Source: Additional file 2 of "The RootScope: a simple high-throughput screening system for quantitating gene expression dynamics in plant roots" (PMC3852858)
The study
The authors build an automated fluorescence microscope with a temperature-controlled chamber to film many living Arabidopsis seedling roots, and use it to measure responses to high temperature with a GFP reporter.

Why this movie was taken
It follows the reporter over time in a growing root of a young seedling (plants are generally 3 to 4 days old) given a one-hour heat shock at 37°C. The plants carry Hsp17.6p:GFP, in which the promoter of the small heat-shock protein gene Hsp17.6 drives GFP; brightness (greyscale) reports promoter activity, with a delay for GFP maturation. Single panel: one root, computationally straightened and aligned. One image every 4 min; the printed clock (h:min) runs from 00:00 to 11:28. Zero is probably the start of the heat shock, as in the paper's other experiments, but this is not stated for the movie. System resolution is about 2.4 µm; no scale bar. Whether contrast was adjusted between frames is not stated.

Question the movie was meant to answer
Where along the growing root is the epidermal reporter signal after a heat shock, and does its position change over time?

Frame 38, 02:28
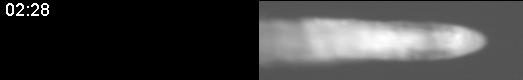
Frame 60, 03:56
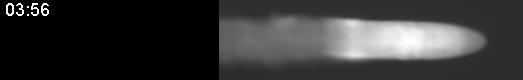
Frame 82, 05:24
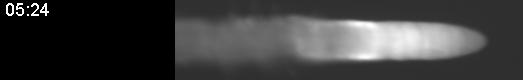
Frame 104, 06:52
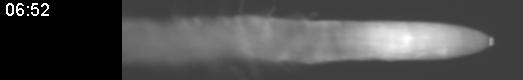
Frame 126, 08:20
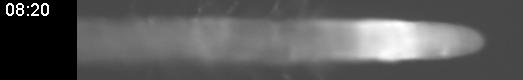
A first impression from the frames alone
The bright flanks may be the rear end of the lateral root cap, breaking up as it is left behind. Seen: at 03:36-05:12 the outer layer is brightest at a sharp rear edge. From 05:24 to 06:32 the flanks drift back and break into thin patches, the upper one sitting almost on top of the root outline, and the outline is ragged there by 06:52-07:32. A new flank patch then appears closer to the tip. The notes call this layer epidermis. Established knowledge: the lateral root cap covers the meristem and ends near where elongation starts, where its oldest cells die and are shed. Inference: heat-labelled cap cells would make a sharp-edged sleeve, and losing a cohort would remove its GFP quickly and move the rear edge tipward. That would explain a fast loss better than dilution, but not the brightness gain in younger tissue. If true, part of the 'epidermal' signal is root cap.

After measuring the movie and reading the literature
Bright root flanks look like epidermis, not cap
Bright patches drifting back along the side of a heat-shocked root fade gradually in the zone where root hairs emerge, so they are more likely skin cells of the root than dying cap cells being shed, although the images cannot prove which layer they are.

What could not be tested comes first. No cap marker, death dye or optical section exists here, so the layer holding the bright flanks is not shown. The test I first relied on, exact coincidence of patches with hair bumps, weakened when repeated independently.

The first reader proposed that bright flanks behind the tip are the rear of the lateral root cap, breaking up. The description is accurate in this one root. After dividing out the changing display scale, flank signal peaks near frame 72. Growth carries it back; the upper flank is two fragments by frame 94, and the outline becomes ragged.

The ragged outline includes bumps, one of which lengthens into an oblique filament beside older ones. These look like root hairs, which the paper names in this zone and which come from epidermis. Two of two upper fragments acquire a bump nearby; one of two gives a filament I could follow; the lower patch gave none. My first match of 0-2 pixels in nine of nine frames shared pixels with the bulge. Sampled independently, bumps lie 2-7 pixels behind the rear fragment and 4-14 behind the front one, and overall matching is no better than chance. So hairs emerge beside the patches; that they emerge from the patch cells is not shown. In the other movie one of two flanks of one root shows a bright shoulder, bump and hair, but the bright maximum moves away from it.

Cap shedding still fits poorly. Cap cells normally die before this zone. The tracked patch fades over about an hour with no step above 14%, and the second root's shoulder with none above 5.7%. The new patch at frames 114-122 is a gain of 52-128%, its peak travelling 70 pixels through tissue that moved five or less; losing a rear cohort cannot produce that.

Against my reading: the upper patch fades faster than its neighbours (0.97 against 1.24-1.29 h), rear signal does fall during sweeps, and fragment stretching (15 to 21 pixels) would also occur in corpses stuck to growing tissue. Some gains are so quick that optics or cell physiology may contribute; unresolved.

The paper already calls this signal epidermal, plots the wave in Figure 7 and places it ahead of root hairs. I put epidermis at about 80% and cap at about 10%. The observation is real; the cap explanation is not supported, and little is new.

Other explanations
(1) Lateral root cap sleeve shed or dying, about 10%. For: sharp edge, ragged outline, faster upper fading, loss at the rear during sweeps; bumps lie beside rather than inside the bright fragments, so a cap remnant next to a hair cell is possible, and attached corpses can be stretched. Against: fragments lie in the hair-forming zone, which wild-type cap cells normally do not enter; no abrupt loss; new patch is a gain; S1 shoulder fades smoothly. (2) Optical or display effects (liquid film, refraction, focus), about 10%. For: gains at f69 and f114-117 occur within minutes, faster than I would expect from new GFP. Against: gains are local after normalisation. (3) Bleaching alone. Against: band brightens again. Some cap contribution nearer the tip (x>400) is untested.

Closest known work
PMC3852858 (opened, nearest): same movie; epidermal waves ahead of root hairs. What is left as new is only the description of one patch splitting and fading beside emerging hairs. PMC7615778 (opened, passages): lateral cap cells die at the start of the elongation zone, with abrupt loss of nuclear GFP at 3-min imaging; that is nuclear release, so only a guide to cytosolic GFP loss. PMC11556792 (opened, passages): cap death normally keeps cap cells out of the elongation zone; no heat shock. PMC4688357 (opened, passages): hair bulges form on epidermal cells after the elongation zone. PMC9012957 (word search only, no match; abstract seen): same type of reporter and imaging in hsfa1d.

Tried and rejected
The 0-2 px bump-patch match did not survive sampling independent of the bulge, so I no longer use it as proof. Layer-slip test failed: mid-root template correlation fell to 0.13. Straight-line hair length was dominated by glow and neighbouring hairs; S1 hair-pixel count did not rise steadily. Root width showed no step (about 39-40 px at x=350), but blur limits this. Drift versus growth speed (Spearman -0.58) is partly built in by tissue movement. Searches for cyclic root-cap death found no paper on this reporter.

